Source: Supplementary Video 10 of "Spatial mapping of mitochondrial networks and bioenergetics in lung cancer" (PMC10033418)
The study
The authors combine PET imaging, respirometry, 3D electron microscopy and live-cell imaging to study how mitochondria are organised and how they work in mouse and human non-small cell lung cancers.

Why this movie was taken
It is part of the measurement of mitochondrial movement in cultured human tumour cell lines under basal conditions. It shows RH2, a human lung squamous carcinoma line; no treatment is stated. A companion movie shows A549, a human lung adenocarcinoma line. It is a single panel, live, on a Zeiss LSM 880 Airyscan confocal with a 100x oil objective. The methods say cells for motility were stained with TMRE, a dye that collects in mitochondria according to their membrane potential; red is probably this dye, but neither the caption nor the label gives a colour key, and what green reports is not stated. The methods describe one image every 20 s for 10 frames, but this file has 60 frames, so its timing is uncertain. No clock or scale bar is visible.

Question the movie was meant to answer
How, and how much, do mitochondria in RH2 cells move over time?

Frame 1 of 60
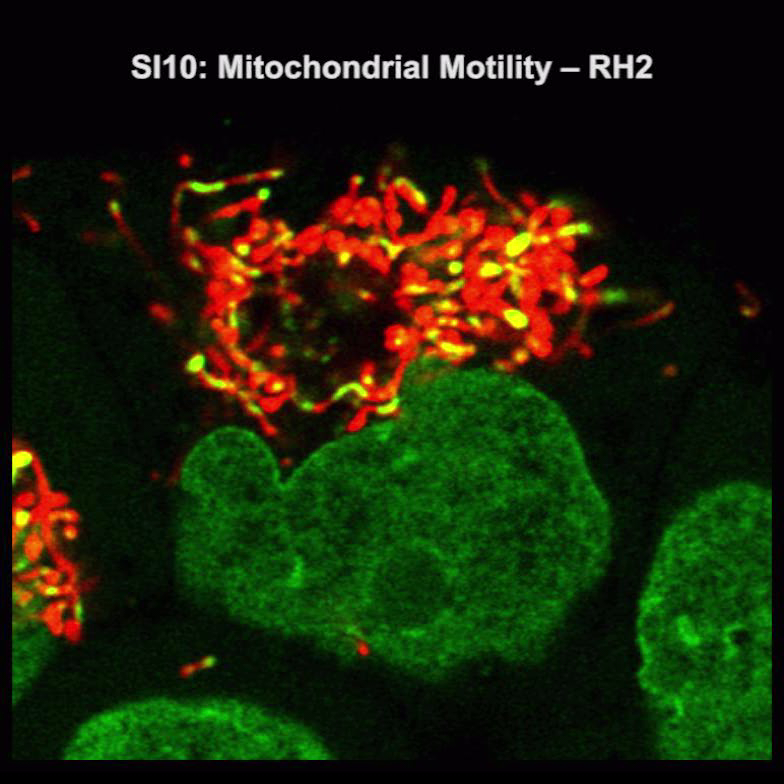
These RH2 squamous carcinoma cells carry their mitochondria as a crowded population packed against one side of the nucleus. In the central cell, short rods, rounded bodies and a few longer tubules ring a mitochondria-poor pocket beside the nuclear cleft, probably the Golgi and centrosome region. Only a few thin mitochondria reach into the outer cytoplasm, and one short piece lies alone beyond the opposite side of the nucleus.

In animal cells generally, kinesin and dynein carry mitochondria along microtubules through Miro–TRAK adaptors, while fusion and Drp1-driven fission remodel them. The movie asks how much such movement occurs here without treatment.

The mitochondria hold what is probably TMRE, so most appear polarised, sustaining the inner-membrane potential that supports ATP synthesis. The second signal is unidentified: it fills the lobed nucleus, spares a round area that is probably a nucleolus, and also marks discrete mitochondrial segments. A nucleic-acid-binding dye is one guess; those segments could differ in dye uptake, mitochondrial DNA or potential, so they cannot yet be called depolarised.

One frame shows arrangement, not motion. The sparse peripheral tubules should be the easiest to follow, whereas crowding may restrict, or simply hide, movement within the cluster.

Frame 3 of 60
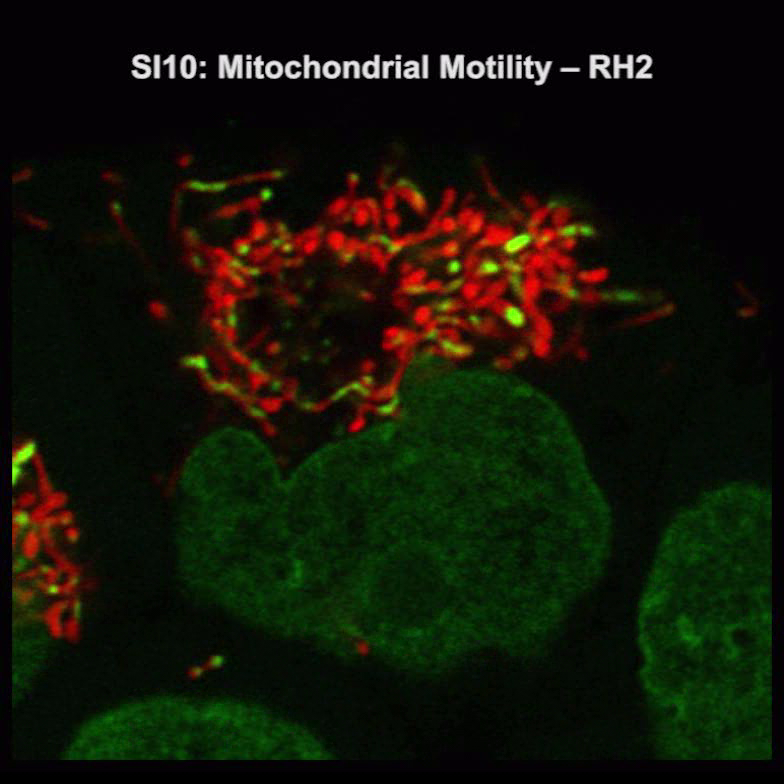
Most of the mitochondria stay anchored over this interval, while a few at the edges shift slightly. The ring around the clear pocket and the dense cluster keep almost the same rods and bends. Beyond the nucleus, the isolated mitochondrion has moved by about a quarter of its own length and keeps its dumbbell shape, two beads on a bridge that now looks thinner. This could be a constriction, but no division is visible and the thinner bridge may only reflect the dimmer display. On the cluster's outer side, a thin tubule carrying the second signal shows more brightly toward the periphery along a path where it was already faintly visible, so tilting into the focal plane is likelier than motor-driven extension.

The same segments keep the second signal, so it marks a lasting difference between mitochondria rather than a brief flicker. Both signals drop together in a single step, and the nuclei fall by about half, so this is a change of display scaling, not depolarisation or ordinary bleaching. The lower brightness also separates clumps into individual rods, so my first note probably overstated the crowding and roundness.

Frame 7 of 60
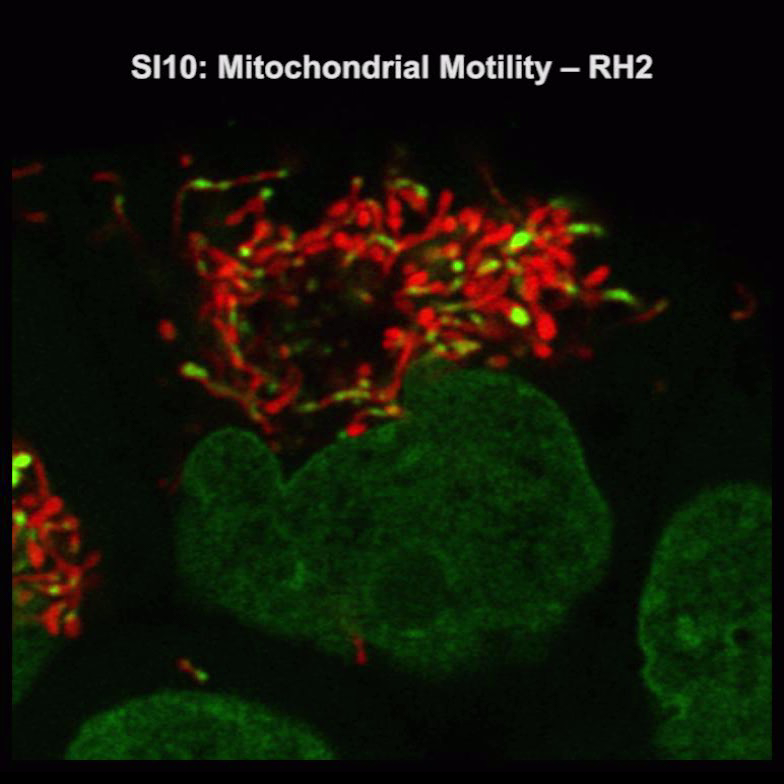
The mitochondria mostly flex and pivot in place, with little net transport, while the nuclei hold still, so neither cell movement nor stage drift explains the changes. The clearest mover is the isolated mitochondrion beyond the nucleus: it fades and shortens, then reappears turned to a new angle, with the second signal still at one end. It probably tumbled through the focal plane. Its two parts travel together, so the constriction has not led to visible division, and they are either one organelle or a tethered pair.

Around the clear pocket, the kinked tubule on the outer edge straightens and the one beside the nucleus flattens, as expected if motors or shifting microtubules tug on mitochondria anchored elsewhere along their length. In the neighbouring cell, a thin tip now pokes out of the cluster.

The outer tubule sharpens abruptly and curves without reaching farther outward, which favours my earlier refocusing explanation over motor-driven extension.

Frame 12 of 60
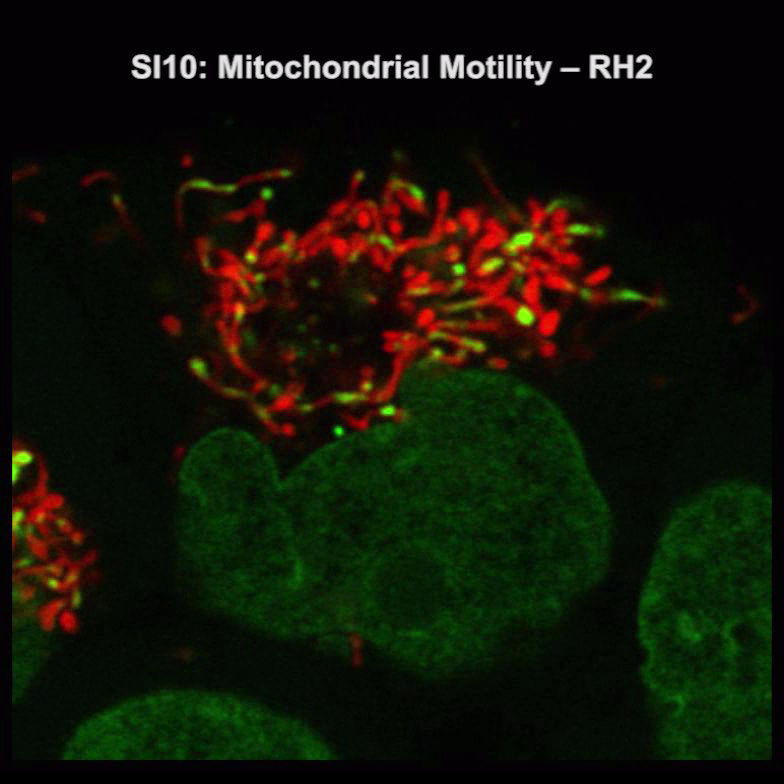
The mitochondria still rearrange locally, with little net transport. Beside the nuclear lobe, short bodies resolve into longer, nearly parallel tubules pointing toward the clear pocket, as expected if they lie along microtubules radiating from a centrosome there, though that remains a guess. The outer tubule straightens until its end meets the tip of a thin neighbouring mitochondrion. It reaches about as far as its faint tail did at frame 3, suggesting bending into focus, not travel. At the far periphery, a thin kinked mitochondrion lengthens by about a quarter from its free end while the kink holds its place; motor pulling or gradual refocusing could do this.

Two spots rich in the second signal could pass for fission products, but the evidence is weak. The bead at the end of a rod on the cluster's outer edge was already there at frame 3. The one against the nuclear envelope was a faint spot by frame 7 and simply sharpens at frame 11 beside a kinked mitochondrion. Both show little TMRE-like signal. Beads entering focus, or non-mitochondrial vesicles, explain them at least as well.

The isolated mitochondrion collapses to a faint blur at frame 8 and hovers as a smear near the same place through frame 12. The nuclei stay about equally sharp, so it probably moved vertically itself.

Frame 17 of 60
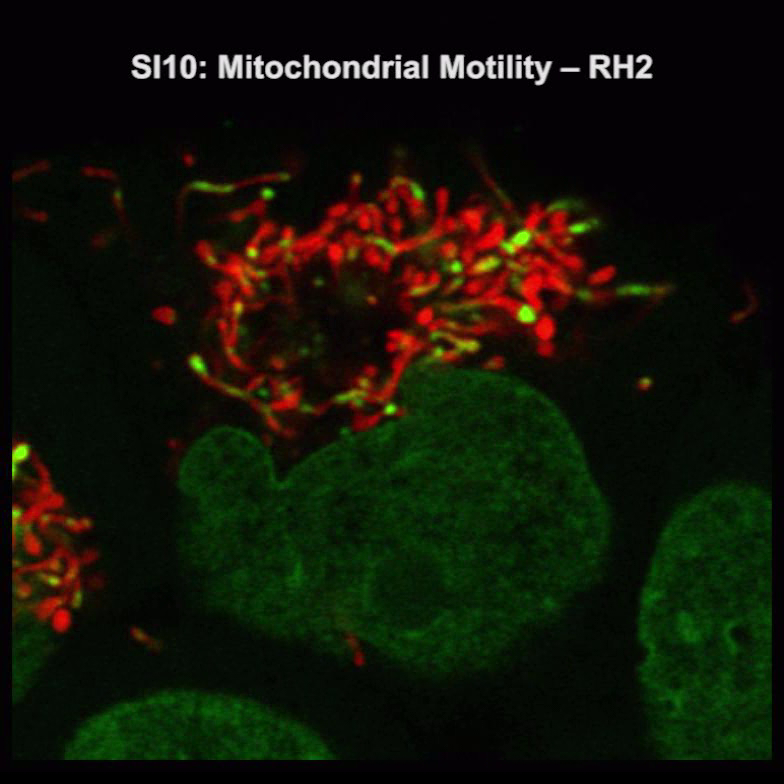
The lone mitochondrion beyond the nucleus returns to focus and makes the clearest move so far. Its faint smear stretches into a dim rod at frames 13–14 while shifting away from the central nucleus, jumps farther the same way at frame 15, then holds still through frame 17. Its total travel since frame 12 is slightly more than its own length, toward the neighbouring cell. That run and stop would fit motor-driven transport between tethering points, but it sharpens as it shifts, so tilting into focus could account for part of it. Beyond the opposite side of the nucleus, a small body with both signals brightens in nearly the same place, so it probably rose into focus.

In the main cluster, the outer tubule straightens and swings slightly, while the parallel tubules hold their order.

Neither fission candidate gains support: the bead on the outer edge stays beside its rod, and the one at the nuclear envelope fades almost in place instead of moving away. The TMRE-like signal persists, giving no sign of general depolarisation.

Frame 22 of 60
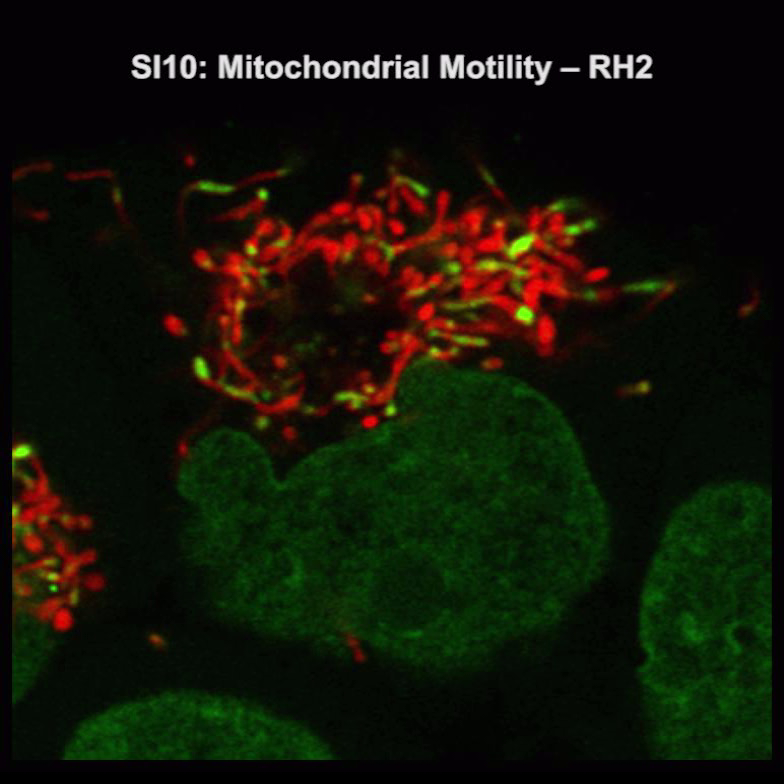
Mitochondria along the nuclear side of the ring partly separate, making this the most fission-like interval so far. A tubule's tail pointing toward the nuclear cleft pulls up against a neighbouring TMRE-rich mitochondrion. At frame 21 its tip carries both signals, and at frame 22 a round two-signal body lies just apart from it. A second, TMRE-rich body beyond the old tail sharpens into a round spot, but it already lay apart from the tip at frame 17. Against the nuclear envelope, an elongated mitochondrion rounds up beside the bead. Drp1-driven division would fit the first change, but no neck is seen breaking, and tubules tilting out of focus could look similar.

Most movement elsewhere stays short-range. The far peripheral mitochondrion is the exception: its free end advances until the strand is more than a third longer, while its kink stays put. In other cells KIF5B pulls such thin tubules out of anchored mitochondria (PMC7478960), although refocusing is possible here. The lone mitochondrion creeps back by about a third of its length toward the central nucleus. A thin mitochondrion appears alongside the small nuclear lobe, and a body outside the ring shifts toward it by roughly half its length. The small two-signal body opens into a short rod without travelling far, so it was probably a tilted mitochondrion.

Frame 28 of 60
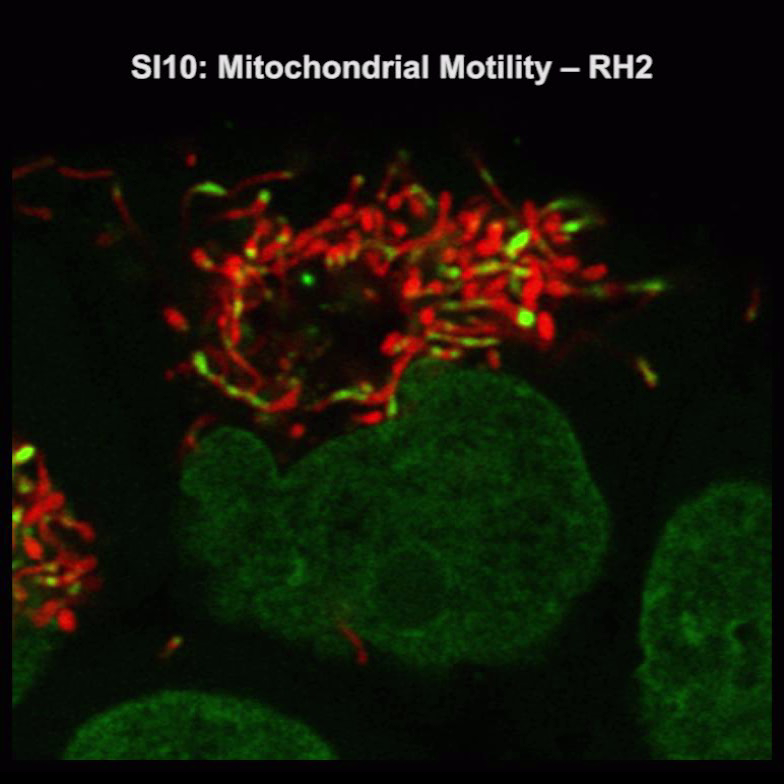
The mitochondrial pieces near the nuclear cleft stay apart, so the separation at frame 22 is not undone, yet it is still not shown to be fission. The TMRE-rich body remains a separate round spot through frame 28, while the two-signal body blurs at frame 23 and lingers as a faint smear in place, probably below or above focus. The ring tubule above them runs up to a neighbouring mitochondrion and shows alternating TMRE-like and second signal; contact, overlap or fusion would look alike. Nearer the larger nuclear lobe, small bodies beside another strand smooth into one continuous outline, the rounded mitochondrion on the envelope flattens into a rod, and the bead beside it stretches into a short segment.

Small bodies carrying mainly the second signal behave differently. One is sharp near the envelope at frame 25 and gone at 26; another hovers, blurred, in the clear pocket before sharpening at frame 28. They are probably mobile vesicles crossing the focal plane, such as endosomes or lysosomes, so this signal cannot be treated as purely mitochondrial or nuclear.

Peripheral mitochondria both pivot and travel. The two-signal rod beyond the cluster swings steeply around its second-signal end. The lone mitochondrion swings over and returns about half its length toward the central nucleus. The far peripheral strand's free end reaches its neighbour by frame 25, retreats at 26–27, then advances again.

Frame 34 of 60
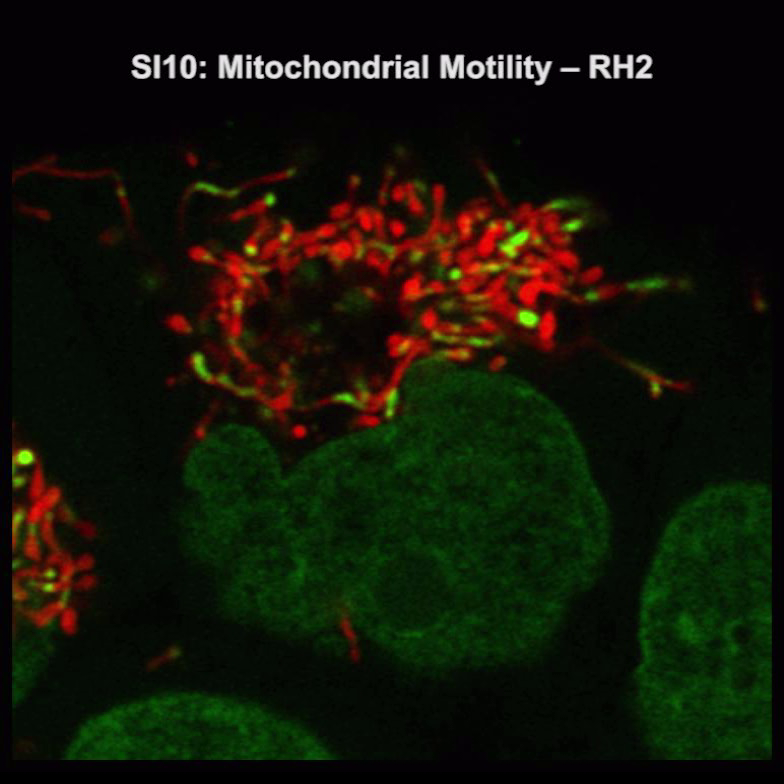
The clearest change is at the cell periphery, where the two-signal rod beyond the cluster now looks like the end of a long, thin mitochondrion. From about frame 29, a faint tail runs back toward the cluster while a TMRE-like branch grows outward, leaving a forked tip. Motor-driven pulling of a thin tubule would fit this gradual outward growth, but the tail probably just came into focus. My earlier notes therefore may have mistaken part of a tethered tubule for a separate rod.

At the far periphery, the lengthening strand closes the gap to its neighbour from frame 29 and runs over or into it, so that by frame 34 the neighbour's own tip sticks out beyond the crossing. That looks more like two mitochondria overlapping than end-to-end fusion, and it continues an advance in which the kinked base has stayed put. The lone two-signal mitochondrion beyond the nucleus mostly pivots.

The second-signal body in the clear pocket drifts toward the nucleus and back by about its own width, then blurs and disappears. That looks like confined jiggling followed by leaving focus, not directed transport. The cluster, including the parallel tubules, largely keeps its layout.

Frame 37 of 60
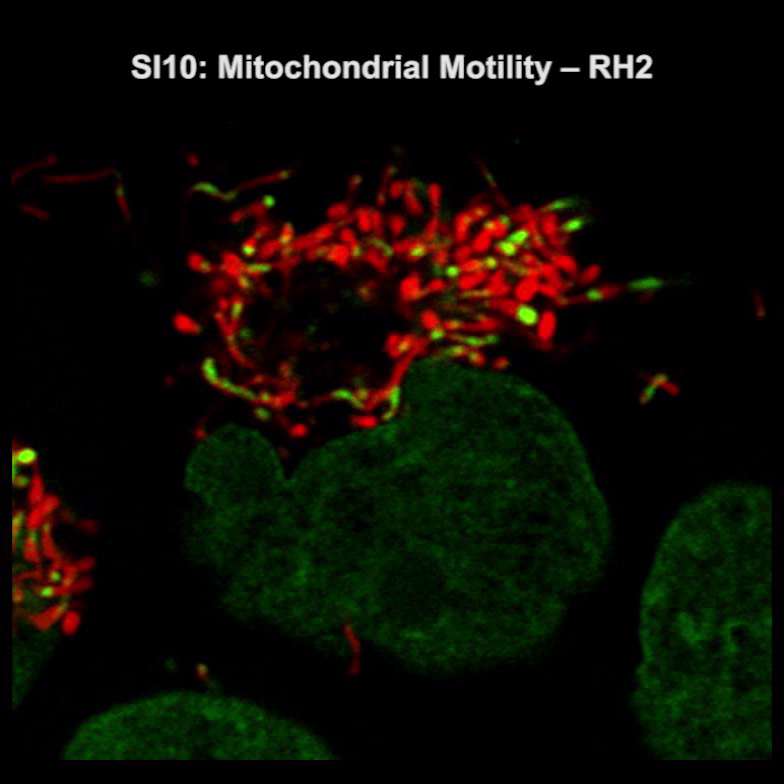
The lone mitochondrion beyond the nucleus travels again. It swings so that its second-signal end leads, then shifts the same way at each step, covering roughly its own length along the gap between the central nucleus and the one below. This is opposite to its run at frames 12–15, so the same organelle can move both ways. Such consistent direction over three steps fits motor-driven transport along a microtubule better than jiggling does. By frame 37 it looks shorter, probably tilting out of focus, and a faint second-signal body lies behind it; nothing shows that this broke off.

The forked peripheral mitochondrion keeps its tip in place while its tail fades, its TMRE-like branch shortening and its other branch lengthening. That argues against sustained outward growth. At the far periphery, the advancing strand separates from its neighbour at frames 36–37: its free end now lies alongside and beneath the neighbour's tip as a distinct end. The two had therefore overlapped, not fused for good. Frame 37 is displayed more dimly, which could hide thin links but not create this offset. The main cluster stays anchored.

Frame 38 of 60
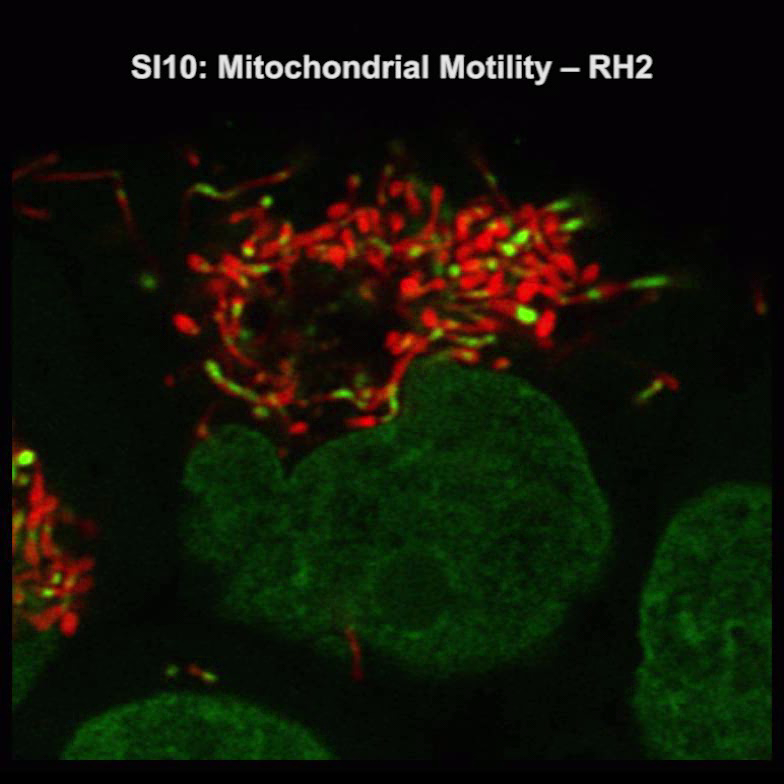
The lone mitochondrion beyond the nucleus pauses after its run. It stays almost where it was at frame 37, but a longer rod is visible again with its second-signal end still leading, so its shortening was probably tilt and not contraction or division. A run followed by a stop would fit motor-driven transport interrupted by tethering, although one step is too short to separate a stop from slower movement. The second-signal body behind it sharpens across a clear gap; it could be a fragment or an unrelated vesicle.

The far peripheral strand reaches farther still, running straight beneath its neighbour as a separate, nearly parallel mitochondrion, so the two are sliding past each other. Some of the added length may be a dim tip hidden by the darker display of frame 37. The forked mitochondrion's faint tail also partly returns, while its fork simplifies to a bend. Nuclei and background brighten too, so this does not show a rise in membrane potential. The main cluster stays anchored, with only slight shifts along the nuclear envelope.

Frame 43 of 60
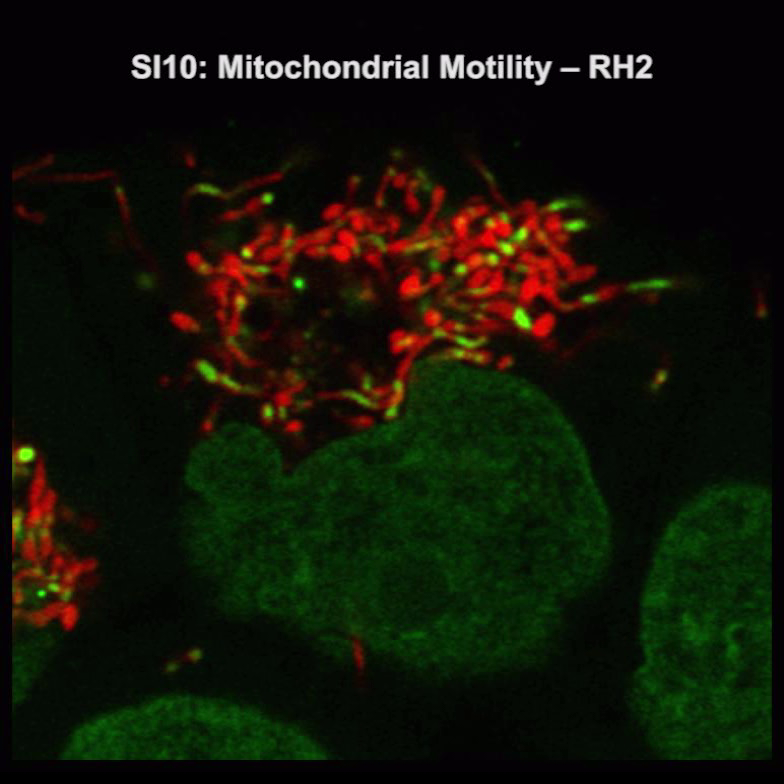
The lone mitochondrion beyond the nucleus stops travelling and goes back to swinging in place, so its run was brief. From frame 39 its leading end swings toward the central nucleus while the second-signal body behind it barely moves. By frame 43 a faint bridge seems to join the two, so that body is more probably the mitochondrion's other end than the fragment or vesicle I suggested. A tethered end with a mobile opposite end would fit this motion; two tethered organelles remain possible.

The forked peripheral mitochondrion loses its TMRE-like branch by frame 40, then turns steeper and looks shorter, probably tilting and not retracting. The far peripheral strand stops lengthening and carries a small second-signal spot along its shaft at frames 39–42.

In the clear pocket, a second-signal body appears blurred at frame 42 and sharp at 43, and a similar one sharpens in the neighbouring cell's cluster. Both fit small vesicles entering focus, so the pattern is not confined to one cell. The main cluster flexes and pivots locally but keeps its layout.

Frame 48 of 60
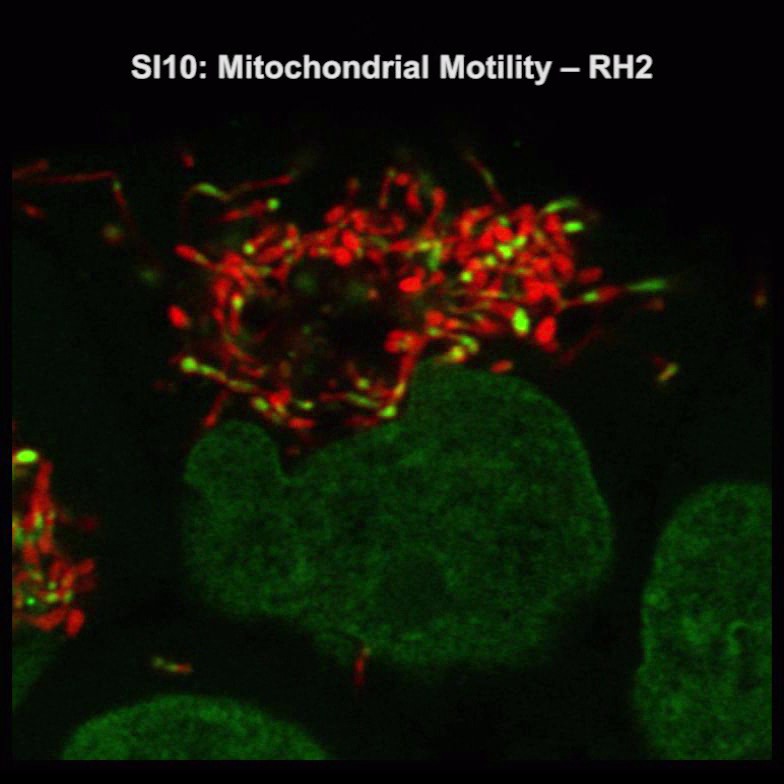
The mitochondria on the outer flank of the ring, away from the dense cluster, now spread slightly outward. A tubule there moves its bead-like second-signal tip outward over several steps, while its thin shaft stretches back toward the nuclear side. A nearby rod also reaches outward, and a rounded body shifts the same way as the nucleus stays put. Motor-driven pulling on the tubule is likely, but shared drift of this flank could reflect moving microtubules or cytoplasm.

The lone mitochondrion beyond the nucleus appears as two separated beads at frame 45, closes up at 46, and becomes a rod turned to a new angle by 47–48. This supports my view of one organelle with two ends, its middle dipping out of focus, although fusion of two pieces is possible.

Along the nuclear envelope, two strands converge into a hook, through bending, overlap or fusion. The clear-pocket body blurs almost in place and disappears by frame 46, again suggesting a vesicle leaving focus.

